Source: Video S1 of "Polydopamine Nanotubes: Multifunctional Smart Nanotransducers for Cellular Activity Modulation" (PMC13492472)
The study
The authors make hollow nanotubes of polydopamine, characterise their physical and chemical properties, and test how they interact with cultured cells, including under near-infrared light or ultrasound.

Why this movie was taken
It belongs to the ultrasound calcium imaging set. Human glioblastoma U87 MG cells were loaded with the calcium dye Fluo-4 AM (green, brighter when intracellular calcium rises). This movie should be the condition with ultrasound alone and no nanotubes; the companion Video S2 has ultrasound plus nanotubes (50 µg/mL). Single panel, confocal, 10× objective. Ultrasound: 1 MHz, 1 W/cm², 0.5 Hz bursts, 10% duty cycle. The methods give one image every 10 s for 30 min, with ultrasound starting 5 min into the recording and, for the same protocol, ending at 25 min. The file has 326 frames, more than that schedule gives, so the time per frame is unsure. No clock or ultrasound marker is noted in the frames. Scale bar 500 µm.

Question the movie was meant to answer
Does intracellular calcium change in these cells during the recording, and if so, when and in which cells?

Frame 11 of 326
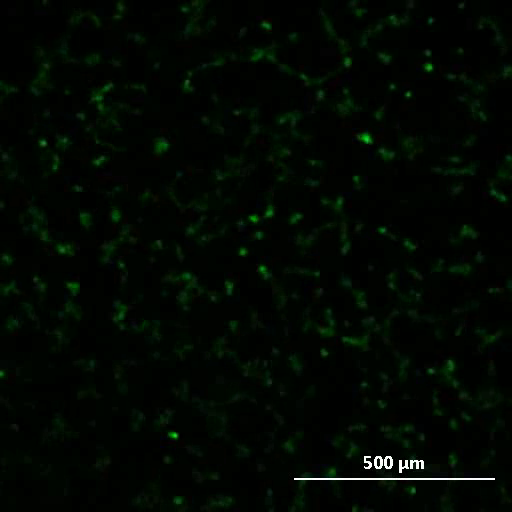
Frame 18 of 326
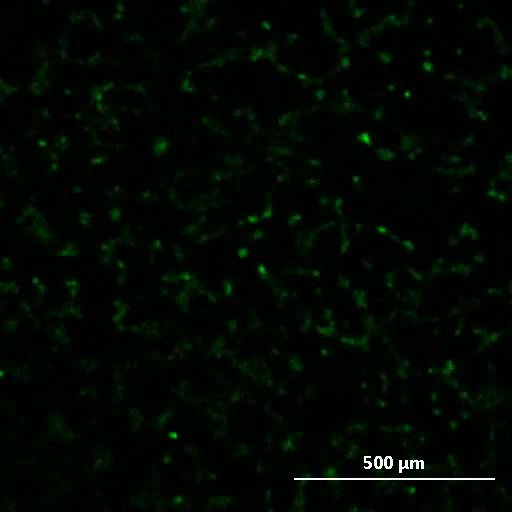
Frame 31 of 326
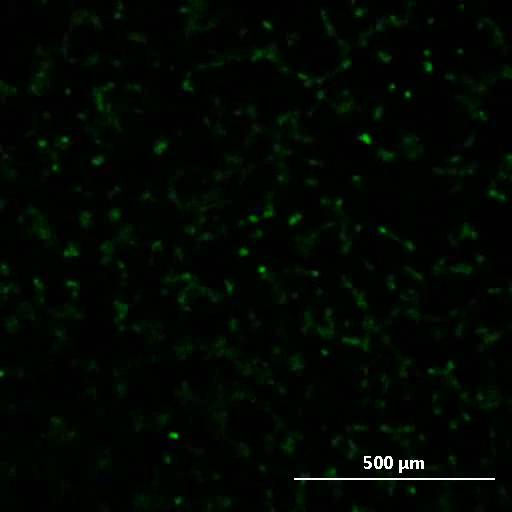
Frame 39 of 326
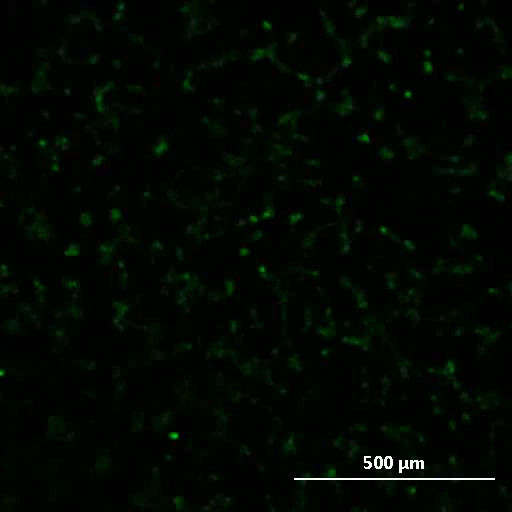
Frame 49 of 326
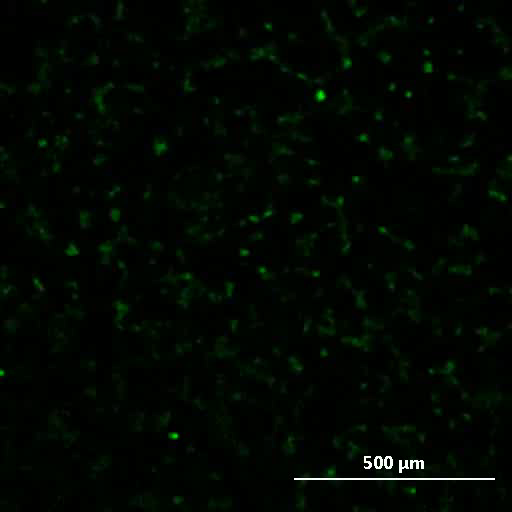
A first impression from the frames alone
The first three slow calcium rises of one cell are almost evenly spaced, and the first two last about equally long. By the notes' timings, the Fluo-4 rises begin near frames 7, 68 and 130, so the intervals are about 61 and 62 frames. That is roughly 5.6 min if the file spans 30 min, or 10 min at 10 s per frame. The first two rises also last a similar time (about 7-39 and 68-101). This looks more like a slow intrinsic oscillator than random events. The second onset arrives about one cycle after the first although scheduled ultrasound started in between on either timing, so there is no visible phase reset. Slow store refilling, store-operated entry or a slow membrane-potential cycle could set such a period, but that is inference. Three onsets in one cell are few, so chance remains possible.

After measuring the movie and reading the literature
One tumour cell's two evenly timed calcium pulses
In a glioblastoma culture given ultrasound without nanotubes, 1 of 193 measured cells switched its calcium signal on and off twice with almost equal timing, starting before the scheduled ultrasound, but it then stayed bright to the end, so an internal clock is not shown and chance is not excluded.

What could not be tested comes first: no recording without ultrasound, no blocker and no focus control is available, and the one regularity test inside the movie, whether the cycle continues, came out against a clock.

Fluo-4 brightens when calcium rises inside a cell. In this field of U87 MG glioblastoma cells, given ultrasound without nanotubes, 1 of 193 measured cells switches between a dim and a bright state with near-even timing. The first reader's timings hold: half-rises at frames 7.9, 69.1 and 132.2, half-falls at 35.6 and 97.7. Intervals are 61 and 63 frames, bright phases 28 and 29, dim phases 34 and 35, and six measures agree.

The changes are probably calcium. The neighbour stays flat, other cells do not step with it, and the field moves 0.3 pixel or less. Width does not change with brightness. But the cell drifts, its outline and area change, and the dye is not ratiometric, so focus or shape may contribute.

The first rise precedes scheduled ultrasound on either possible time base, so that rise is unlikely to be evoked. Whether it belongs to a clock is much weaker. There are two intervals from one cell. Among multi-event cells in both movies, 5 of 67 consecutive interval pairs match this closely. Matching both dwell types is rarer: this is the only 1 of 157 cells within 5%, but it is also the best of 460 windows and was chosen for looking regular. The third bright phase never ends: by peak value no later frame falls below half height, and the 60-frame periodicity disappears. At most this was a brief rhythmic bout before a sustained state. 'No phase reset' rests on one onset, no marker and an uncertain time base, so it is not a test. Store refilling or membrane voltage as timer is inference only.

In the nanotube movie, 0 of 103 cells shows a comparable match; one cell is faster and roughly rhythmic.

The paper says Video S1 shows minimal spontaneous activity and calls 'on/off' oscillations characteristic of nanotubes plus ultrasound. This one cell shows on/off behaviour without nanotubes; it says nothing about the population. Figure 6 could not be opened.

The nearest paper opened reports spontaneous calcium oscillations of varying frequency in 36% of U87MG cells in serum, but none without it (PMC4032497); no serum is mentioned for the imaging medium here. What is left as new is only the slow, square, near-even pair of cycles in one cell. The observation is real, the mechanism untested, the result modest.

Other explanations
(a) Even spacing by chance or selection, about 45% (within the main reading). For: only two intervals; 5 of 67 consecutive interval pairs in multi-event cells of both movies match within 3% relative difference, this pair included. On dwells, this cell has the best match of 460 on/off/on/off windows in 157 cells, and it was picked because it looked regular; the next-best values, 0.067-0.09, follow this cell's 0.036 without a wide break. Against: it is the only 1 of 157 cells under 0.05, and simulated joint matching within 2% is rare: 0.07 expected over 37 cells at dwell CV 0.5, 0.20 at CV 0.3, but 1.25 at CV 0.3 with 5% tolerance. The permissive detectors count noise steps, so these base rates are rough.
(b) Ultrasound-paced: first rise under 3%; second and third about 8%. They begin about 14 or 38, and 77 or 101, frames after scheduled onset, and other cells' median does not step. 'No phase reset' is not a test: one onset, no marker, uncertain time base.
(c) Focus, shape or motion, about 10%. For: drift, changed outline, changed FWHM area. Against: width does not shrink when bright, dim levels are revisited, neighbours flat.
(d) Compression or display artefact, under 3%: steps last about 30 frames, not 12.
(e) Store refilling, store-operated entry or a voltage cycle as timer: possible, wholly untested in these movies.

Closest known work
Nearest: PMC4032497 (passages opened): U87MG; 36% of cells in serum show spontaneous Ca2+ oscillations at varying frequencies in 15 min, with a 1-9 event class; none without serum. Same: cell line, spontaneous single-cell events, single-wavelength confocal imaging. Differs: wound migration on Matrigel; the passages read describe no regular minutes-long plateau cycle. Left as new: only the slow, square, near-even pair of cycles in one cell.
PMC6213908 (passages opened): review; glioblastoma Ca2+ oscillations with period of several tens of seconds, serum-induced in U87-MG; store-operated and KCa3.1 model. Same: cell type, candidate mechanism. Differs: much faster.
PMC3893197 and PMC6927941, passages opened: striatal neurons and astrocytes with spontaneous slow Ca2+ events up to about 200-300 s. Same: minutes-long plateaus. Differs: brain slice, varied patterns.
PMC12798788 (passages opened): patient-derived glioblastoma cells, ultrasound with or without piezoelectric particles; no single-cell rhythm in the passages read.

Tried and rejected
Field-wide focus or lamp change: neighbours and other cells do not step. Neighbour coupling: (386,153) flat. Compression rhythm: 12-frame spacing versus 30-frame pulses. Duplicated or spliced frames: none; the extra keyframe at 162 is of ordinary size. Same period in other cells: none found; other repeating cells in this movie have interval CV 0.28-0.62. Continuing cycle after 132: absent. Phase reset: not testable. Event finders: the strict one missed this visible cell and was discarded; the looser one finds onsets 8, 69, 133 but also noise. The dwell finder recovers onsets 9, 72, 134 but places a false 'off' at 183 because its baseline follows the plateau; it marks at least one onset in 130 of 193 cells, so its counts are used only as a rough base rate.

